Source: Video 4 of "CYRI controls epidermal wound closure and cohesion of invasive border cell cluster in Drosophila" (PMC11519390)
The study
CYRI proteins bind the GTPase Rac1, which also acts on the WAVE complex and so on branched actin. The authors remove or overexpress fly CYRI and examine single cells and epithelial tissues, including the laser-wounded epidermis of living pupae.

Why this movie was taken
It compares single-cell wounds between genotypes in the dorsal abdominal epidermis of pupae 18 h after puparium formation. Epidermal cells express Lifeact-EGFP (A58-Gal4 driver), shown in grey, which labels F-actin. Five panels, left to right: wild type (WT); overexpression of wild-type CYRI (CYRI-WT OE); overexpression of CYRI with two conserved arginines in its Rac-binding module changed to aspartic acid (CYRI-R163/164D OE); homozygous cyri Δ2 mutant (2-bp deletion); and cyri Δ11 (11-bp deletion), per the caption over a deficiency removing the gene. The yellow asterisk marks the ablated cell. Spinning-disk microscopy, one image every 30 s; the printed clock runs from -00:30 to 59:30 min:s, with ablation at 0. Scale bar 50 µm.

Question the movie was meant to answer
Does changing CYRI alter how the epidermis responds to a single-cell wound, and if so, how?

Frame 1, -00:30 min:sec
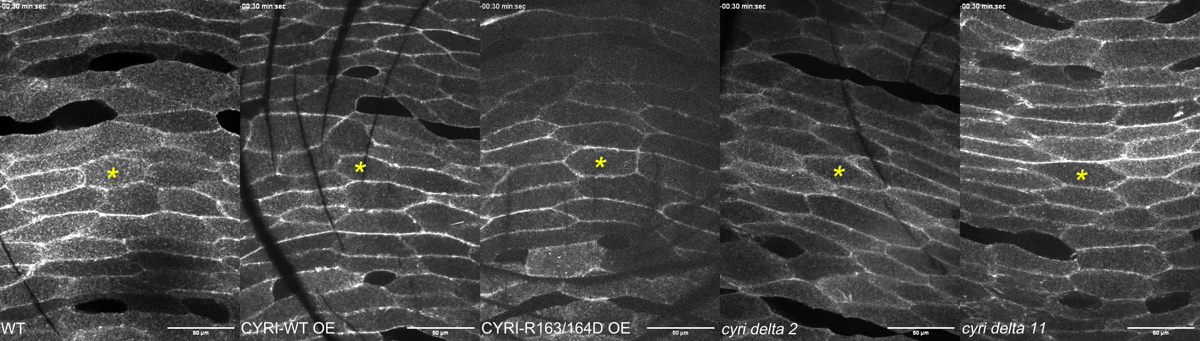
The dorsal abdominal epidermis of the pupa is a single sheet of large, flat larval epidermal cells, still intact here 30 s before ablation. Each cell carries a cortical F-actin belt where it meets its neighbours, so Lifeact traces continuous borders around the marked cell and those around it. Finer puncta across the wild-type cell surfaces probably reflect a sparse apical actin meshwork. The dark, cell-sized patches are probably cells expressing little or no Lifeact rather than holes.

In other epithelia, killing one cell prompts its neighbours to assemble actin at the wound edge, as a contractile actomyosin cable and as Rac-driven protrusions. Active Rac1 switches on WAVE, which drives Arp2/3 to build branched actin; CYRI competes with WAVE for active Rac1 and so restrains this step in mammalian cells (PMC7955166). Raising or removing CYRI therefore tests how tightly Rac signalling must be set, while the R163/164D form asks whether CYRI must bind Rac to act.

Before wounding, all five epithelia are cohesive, with mostly elongated, closely fitted cells, so altered CYRI has not grossly disrupted the sheet. Lifeact is dim in both the R163/164D and Δ2 panels and border signal strong in Δ11, but expression and imaging depth vary, so wound responses are best judged against each panel's own baseline.

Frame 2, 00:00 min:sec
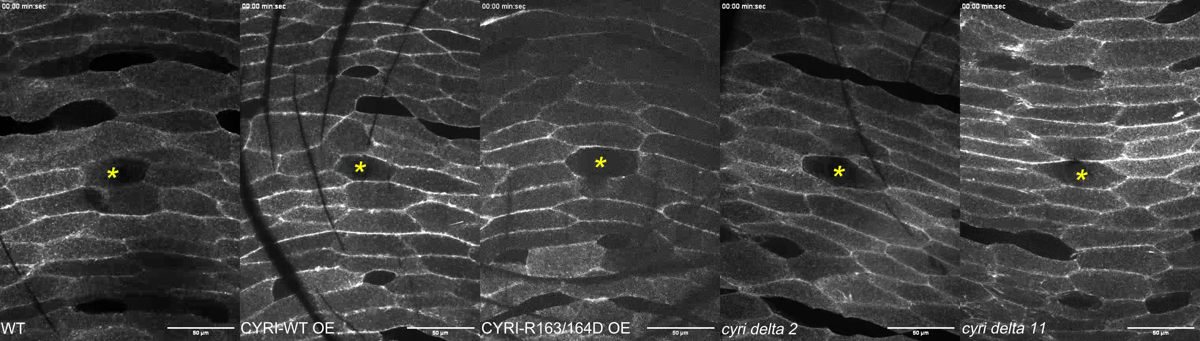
The laser has just destroyed one cell in each epithelium. Within a single 30 s interval the marked cell loses internal Lifeact signal in all five genotypes, most completely in R163/164D and only in part in Δ11, where one end keeps its grain. Membrane rupture, leaking cytoplasm and collapse of the apical actin meshwork would explain this. Photobleaching could contribute, so only a lasting failure to recover and a neighbour response will confirm death.

The gap keeps roughly the outline of the lost cell and the surrounding junctions hold, so there is little immediate recoil. The damage or bleaching is not confined to the target: a dark patch also appears in an adjoining wild-type cell, in the cell below the R163/164D wound and above the Δ2 and Δ11 wounds. The whole wild-type field drops by about 40% in this one step, far from the wound as well as near it, while the other four panels barely change, so that dimming is probably an imaging or display change rather than a tissue response.

No neighbour has yet built a distinct actin band or protrusions at the wound edge. In other epithelia, calcium enters within seconds, whereas actin assembly takes minutes, so no CYRI effect can be judged yet.

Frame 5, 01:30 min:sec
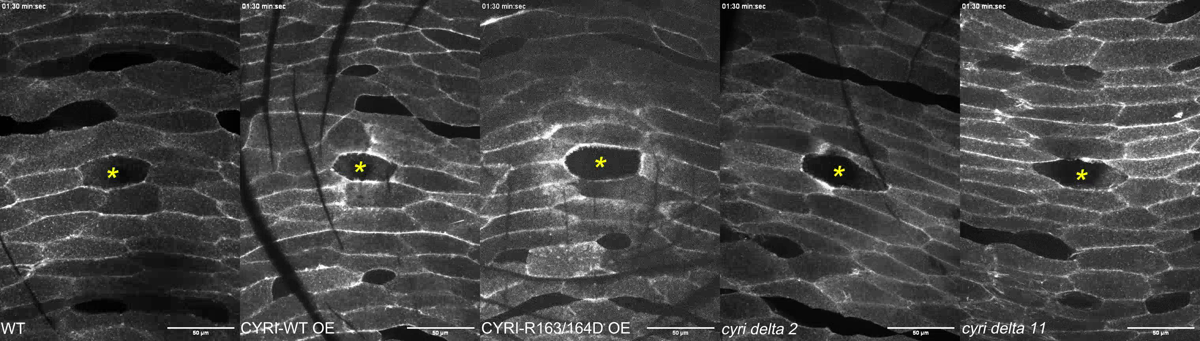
Neighbours are now assembling F-actin toward the dead cell, whose interior stays dark, arguing against simple bleaching. In R163/164D, Lifeact rises along the upper wound edge within 30 s, then thickens into a nearly continuous band with a finely toothed inner margin, weaker along the lower edge. The teeth may be early protrusions. Lifeact also climbs across neighbouring cell surfaces and at a junction one cell away, so the damage signal, probably calcium acting through Rho-family GTPases, reaches beyond the edge.

In Δ2, actin first gathers in patches near one end of the wound; CYRI-WT OE follows with a patchy rim by 1:30, and Δ11 shows only a short bright stretch. Wild type has barely responded, and its adjoining dark patch refilled within 30 s, favouring bleaching or transient disruption over lasting damage.

No gap has clearly narrowed, so assembly precedes closure. Both overexpression and loss give early responses, and wound severity may vary, so these onsets do not yet rank CYRI's effect.

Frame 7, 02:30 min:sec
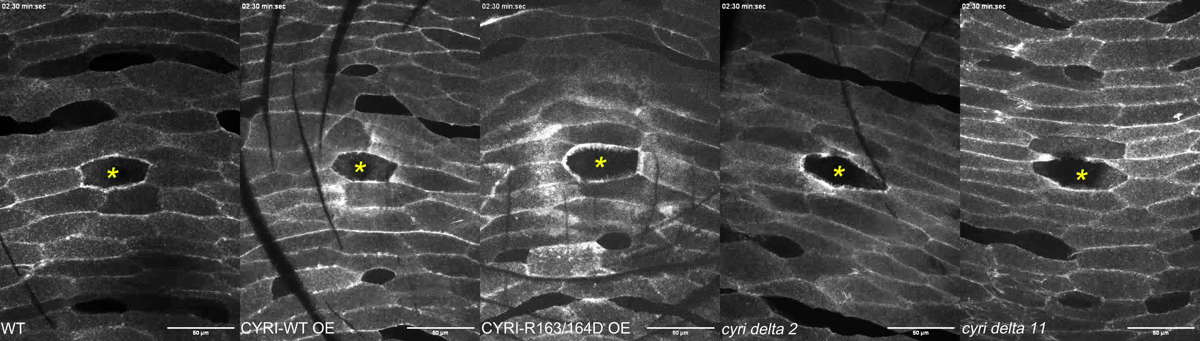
Neighbours in all five epithelia now line the dead cell with F-actin. Wild type catches up: at 1:30 it had barely reacted, but a thin, fairly even rim now encircles most of the wound, so its lag was only about a minute and onset remains a weak basis for comparing genotypes.

In R163/164D, the teeth along the upper edge have lengthened into close-set spikes pointing into the gap, and the lower edge has gained a band with smaller teeth, so this gap alone has begun to narrow. Growth from a fixed rim suggests that neighbours are polymerising actin into protrusions, probably through Rac, WAVE and Arp2/3, although bundled filopodia could look similar. Δ2 and Δ11 edges are also becoming ragged, while CYRI-WT OE stays patchy.

A surface response also spreads beyond the edge. In R163/164D, Lifeact rises in a zone that is moving outward: cells about 22-32 µm from the wound centre have just peaked at half again their starting level, while those farther out are still climbing. CYRI-WT OE neighbours rise by about a third close to the wound, and Δ11 brightens the border of the cell above its wound. This order suggests a signal travelling from cell to cell, probably calcium, although calcium is not imaged. Wild type shows almost no such rise.

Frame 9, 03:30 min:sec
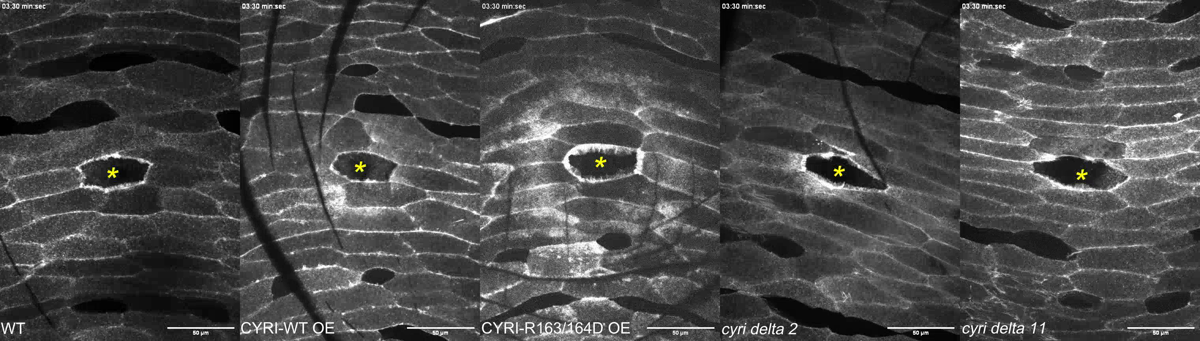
Neighbours now concentrate F-actin at the wound margin, while the surface response keeps spreading outward. In R163/164D, Lifeact falls back in cells about 22-32 µm from the wound centre but climbs to about 1.6 times its starting level at 45-60 µm, several rows away. The peak has taken about 1.5-2 min to cross some 25 µm, so it behaves like a travelling wave of roughly 15 µm per minute rather than a uniform flush. In CYRI-WT OE and Δ2 the milder rise near the wound is still growing, and Δ11 cells brighten slightly.

At the R163/164D edge, the close-set spikes lengthen and their bases merge into a thicker band, deepest along the upper edge, with spikes also growing from the lower edge. The outer wound outline barely moves, so the dark gap narrows because protrusions fill it from a held rim rather than because a cable draws it shut. This fits sustained Rac-WAVE-Arp2/3 activity, perhaps with bundling, though neither is imaged directly.

Wild type also thickens its rim, with a beaded lower edge but shorter projections. Δ2 and Δ11 build up their lower margins, whereas the CYRI-WT OE rim stays thin and patchy. Stronger protrusion in R163/164D is suggestive, but this is one wound per genotype.

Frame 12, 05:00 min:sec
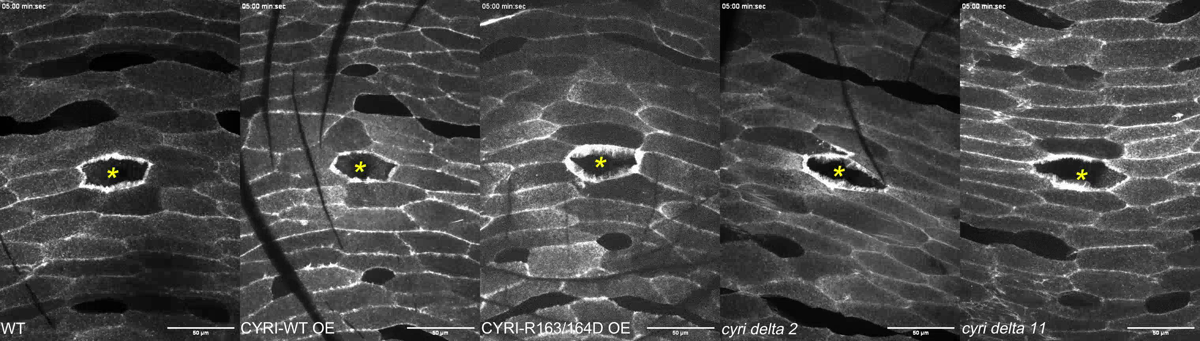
Edge neighbours now commit F-actin to the wound margin as the tissue-wide response subsides. In R163/164D, diffuse Lifeact fades from cells one to three rows away, leaving their borders clearer, while the rim stays intense. Its upper spikes merge into a deeper fringe and the lower-left spikes lengthen, so the gap tapers at that end while the outer outline barely moves. This still favours protrusion over cable contraction.

The other genotypes are catching up: CYRI-WT OE now has a brighter, nearly continuous rim, so its earlier patchiness was at least partly a delay. Wild type's band thickens, Δ2 strengthens its lower edge, and Δ11 fills in its weak upper edge.

As that Δ11 edge fills, Lifeact drops across the cell above it. That neighbour may be moving actin from its surface meshwork to the wound, though Lifeact redistribution or a focus shift could contribute. R163/164D still has the deepest fringe, but these single wounds cannot establish a genotype effect.

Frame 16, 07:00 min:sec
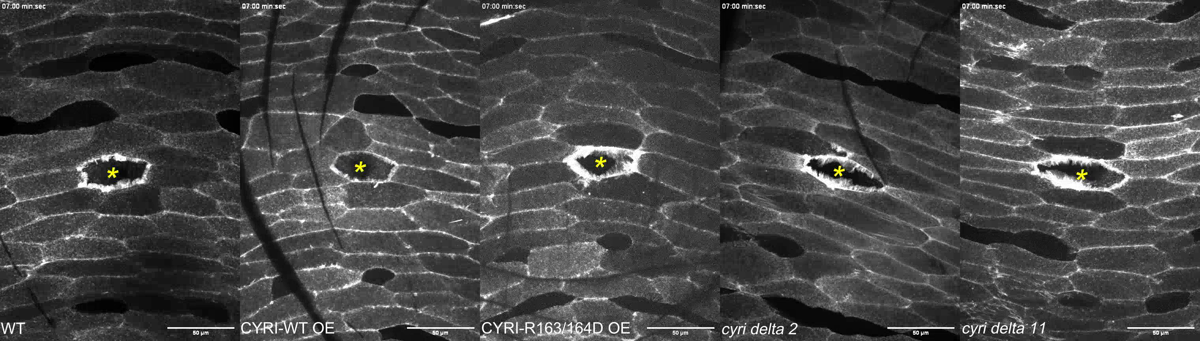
Edge neighbours now advance F-actin protrusions into the space of the dead cell, most visibly in R163/164D and Δ11. In R163/164D, the weakly covered end of the wound fills with fine spikes and the fringe deepens all round, so the gap shrinks from a long lens to a compact opening. The outer outline moves little, again favouring protrusion over cable contraction, probably driven by Rac-WAVE-Arp2/3 activity. A branched actin tuft also grows outward from the lower rim, perhaps a neighbour extending over or under the adjacent cell.

Δ11 builds a deep lower fringe that narrows its gap to a slit, and Δ2's lower edge stays spiky. Wild type keeps a beaded rim with modest narrowing.

The CYRI-WT OE rim becomes thinner and dimmer by 7:00, so the catch-up I described at 5:00 was not sustained. Excess CYRI might limit Rac-driven assembly, but its nearby borders dim too, so focus may contribute. The R163/164D surface signal keeps fading, as the wider response subsides.

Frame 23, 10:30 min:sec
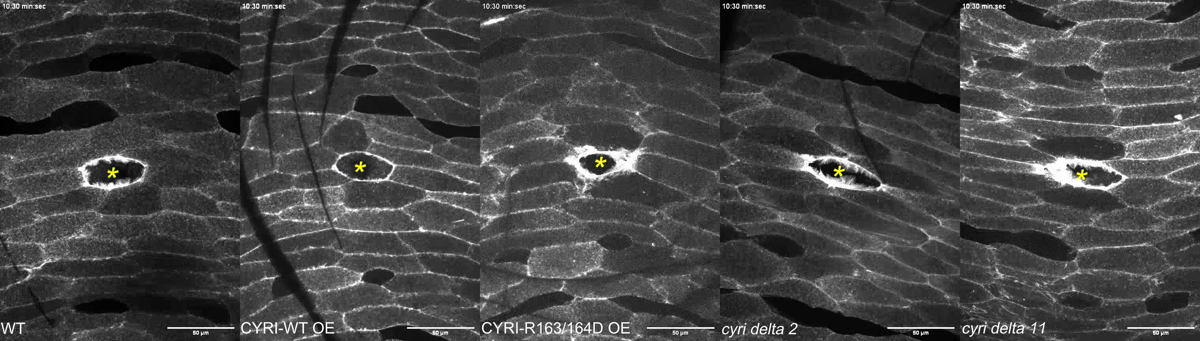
Edge neighbours now close the Δ11 wound unevenly. Spikes from its lower edge lengthen and meet the teeth of the upper edge at one end, fusing into a dense F-actin mass by about 9:00-10:00. The dark gap therefore retreats toward the other end, where the rim stays thin with only small teeth. "Slit" overstated closure at 7:00, because that half is still open. The outer outline barely moves, so protrusions continue to do most of the filling, probably through Rac-WAVE-Arp2/3. Their patchiness suggests that neighbours differ in protrusive activity.

R163/164D shrinks its gap further to a small, rounded opening while actin processes still radiate outward from the rim. Δ2 keeps a comb of spikes, with slower narrowing.

Wild type keeps a compact rim and narrows modestly. The CYRI-WT OE rim becomes smoother, brighter and continuous, so its dimming at 7:00 did not last. Its few visible spikes fit a more cable-like edge, as expected if excess CYRI restrains Rac, but myosin is unlabelled and this is one wound.

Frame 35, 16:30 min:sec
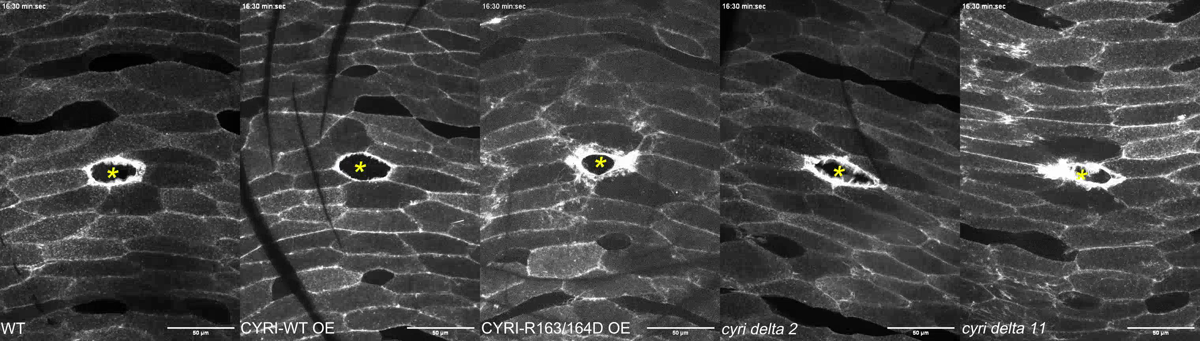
Edge neighbours now close their wounds at very different rates. Wild type speeds ahead, losing more than a third of its gap in 6 min. Its rim thickens inward, the thin end, which had lagged, fills from about 13:30 with a loose actin meshwork, and the rim itself draws in, from about 50 to 45 µm long and from about 24 to 20 µm across. Local assembly, perhaps branched actin or ruffles, is therefore joined by contraction or by neighbours spreading inward; myosin is unlabelled, so these cannot be separated. A small actin point also forms on the lower edge where a neighbour junction meets the rim, as if the junction were being pulled.

CYRI-WT OE keeps a smooth, brightening rim around a gap that narrows by only about a tenth. A strong actin band is therefore not closing this wound quickly, consistent with restrained Rac-driven protrusion.

In Δ2, the spikes merge into a thicker fringe and the gap tapers. Δ11's fused mass advances further into its remaining opening. R163/164D nearly stalls at its small rounded gap, also losing only about a tenth, while actin tufts persist along neighbouring borders; its early lead therefore did not bring rapid completion. Each is still a single wound.

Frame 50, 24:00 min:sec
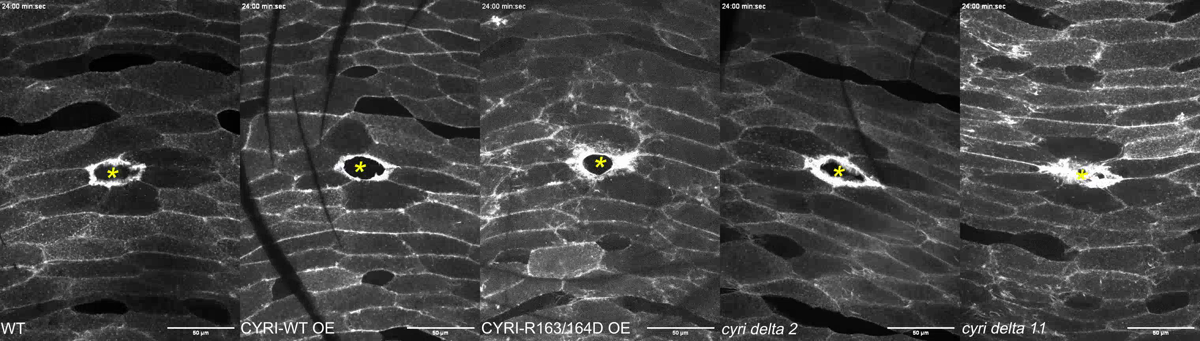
Edge neighbours bring the Δ11 wound close to closure by joining protrusions across it. The fused F-actin mass spreads into the open end, where actin strands split the gap, and by 24:00 only small dark pockets remain, though the asterisk hides part of the centre. Actin filling the gap is not yet proof of a resealed epithelium.

The CYRI-WT OE wound now makes its largest advance since its rim formed, losing about 30% of its gap. Its whole rim draws inward and thickens while few spikes enter the gap, so this fits a contracting actin ring better than protrusive filling, although myosin is unlabelled.

In wild type, the loose meshwork at the thin end resolves into a strand that cuts off a small pocket from a rounder main opening, and an actin spike grows outward from the upper rim from about 17:30. Δ2 keeps tapering slowly. R163/164D remains stalled despite persistent tufts, so abundant F-actin alone does not ensure closure.

The cells bordering the wild-type and CYRI-WT OE wounds meanwhile lose surface Lifeact, falling to about 20-25% below their level just after ablation, as Δ2 and Δ11 neighbours had already done. They may be moving actin from the surface meshwork to the wound, or thinning as they stretch. R163/164D neighbours show no such net loss.

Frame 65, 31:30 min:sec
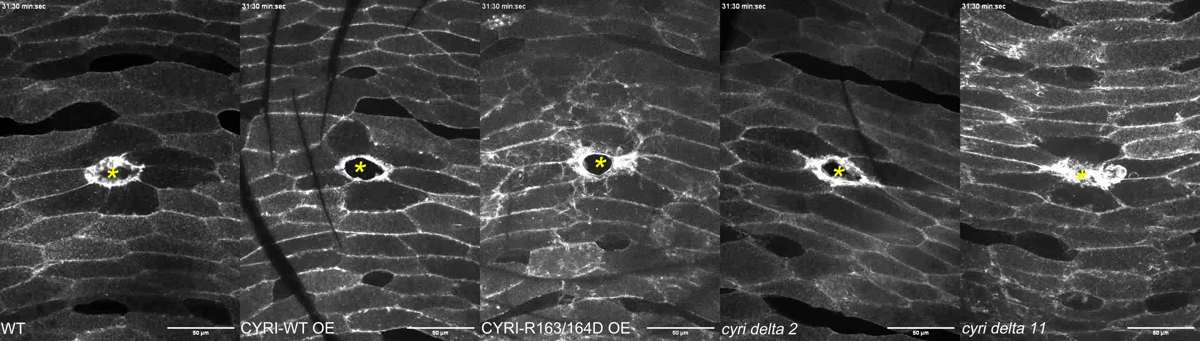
Edge neighbours keep remodelling F-actin at every wound, but only some direct it into the gap. In wild type, new meshwork spreads from about 27:00 out of the upper rim and the end opposite the formerly thin one, leaving a smaller opening broken by strands. A compact actin ball about 5 µm wide appears just outside the upper rim at 26:30 and is gone within about 2 min, and a rounded area beside the far end brightens and then collapses into a dense knot by 31:30. Such brief round bodies fit blebs or vesicles better than lasting protrusions. Δ2 shortens its tapered gap as its fringe thickens.

Δ11 fills most remaining pockets, and from about 25:30 rounded, actin-lined loops swell at one end of the mass, so cells remain active after the gap has largely filled. Their smooth, bubble-like outlines suggest blebs, although ruffles are possible. Resealing is still unproven.

R163/164D stays stalled, its gap now a smooth oval without inward spikes, while fine processes grow from the lower rim away from the wound and branched tufts keep rearranging several cells away. Protrusive activity therefore persists but is poorly directed, perhaps because Rac activity is not confined to the wound edge. CYRI-WT OE keeps its compact rim and narrows by about a tenth.

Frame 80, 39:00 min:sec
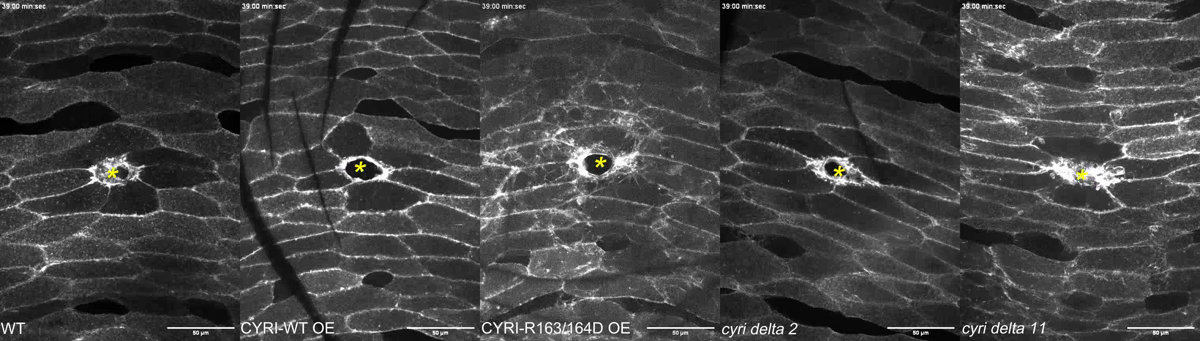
Edge neighbours keep reorganising F-actin, but net closure is slow and the genotypes stay divergent. In R163/164D, the gap remains a smooth oval of nearly the same size for the whole 7.5 min, while the solid rim loosens into curved strands and its bright end splays into fine spikes pointing away from the wound. A tuft in the neighbouring cells also condenses into a dense, ruffle-like patch. Actin is therefore turning over rather than frozen, which supports poorly directed protrusion, probably from Rac activity that is not confined to the edge.

Δ2 makes the clearest advance: lacy actin fills the long end of its gap, so the opening falls by roughly a third or less and what remains is round and ringed by a thin actin line. Wild type shows a star-shaped rim with a similar small, round opening beside its filled part. Many points of the star lie where neighbour borders meet the rim, so they may be pulled junctions as much as outward protrusions. Δ11's rounded loops compact into a lobed mass over the filled wound, showing that its surface stays active after gap filling. CYRI-WT OE keeps its open gap and compact rim, still closing little.

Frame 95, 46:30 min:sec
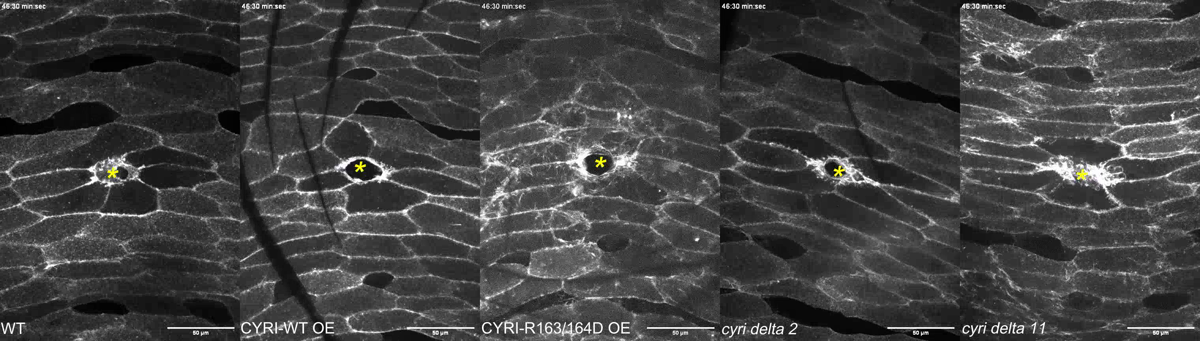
Edge neighbours keep turning over F-actin, but this brings little closure. In R163/164D, the oval gap even widens by about a tenth and becomes rounder, as rim strands and fine processes rearrange in surrounding cells. The ruffle-like patch above the wound shrinks into a few bright puncta by about 44:00, and a curved actin border outlines a dark area in a cell nearby. Cells beyond the edge therefore remain active, which fits poorly confined Rac activity, though Rac is not imaged.

In Δ11, a rounded dark area swells beside one end of the filled wound from about 39:00 without an actin border. Actin outlines it faintly at 41:00 and brightly by 41:30, as a ring about 15 µm long, and it then collapses and is gone by 43:30. Because actin arrives after the swelling, this resembles a bleb, whose cortex re-forms once expansion stops and then retracts over 1-2 min (PMC4632591), more than a ruffle pushed out by polymerisation. A large vacuole or macropinosome gaining an actin coat is also possible, so it is weak evidence for excess Rac. Wild type briefly forms a smaller round body outside its upper rim around 44:00, so such events are not unique to the mutant.

Wild type otherwise keeps its angular rim and round opening. Δ2's fringe becomes lacier without further narrowing, and CYRI-WT OE still holds an open gap.

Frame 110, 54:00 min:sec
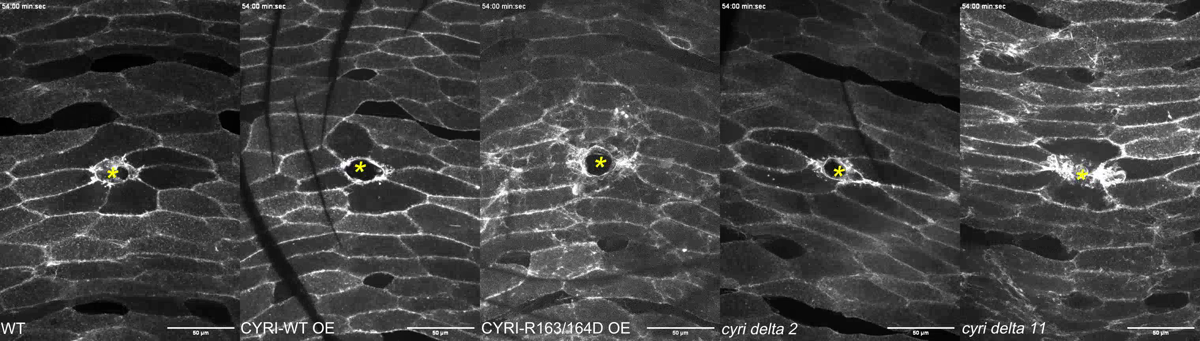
Edge neighbours are still turning over F-actin almost an hour after ablation, but they redistribute or dismantle it more than they advance. In Δ11, the compact mass over the filled wound loosens, and from about 52:30 rounded, actin-lined loops swell again at one end, clustering by 54:00 into a lobed fan. Their bubble-like shape fits repeated blebbing, though ruffles or macropinocytic cups remain possible, so this activity does not by itself show unrestrained Rac.

In R163/164D, the gap grows slightly and becomes nearly circular, with a thin actin ring around it, while the dense actin at one end of the rim thins and splays. Tufts keep changing along borders several cells away. A rounded actin body near the wound persists throughout, so not every structure turns over quickly.

Δ2 thins its lacy fringe without further closure, suggesting net disassembly there, and leaves a round opening edged by a fine ring. Wild type keeps its partly filled rim around a similar round opening, and a faint loop swells above its upper rim from about 50:00. CYRI-WT OE keeps its open gap. Borders of cells around the wild-type wound now stand out sharply against depleted surfaces, so neighbours hold actin at their junctions even where the surface meshwork has thinned.

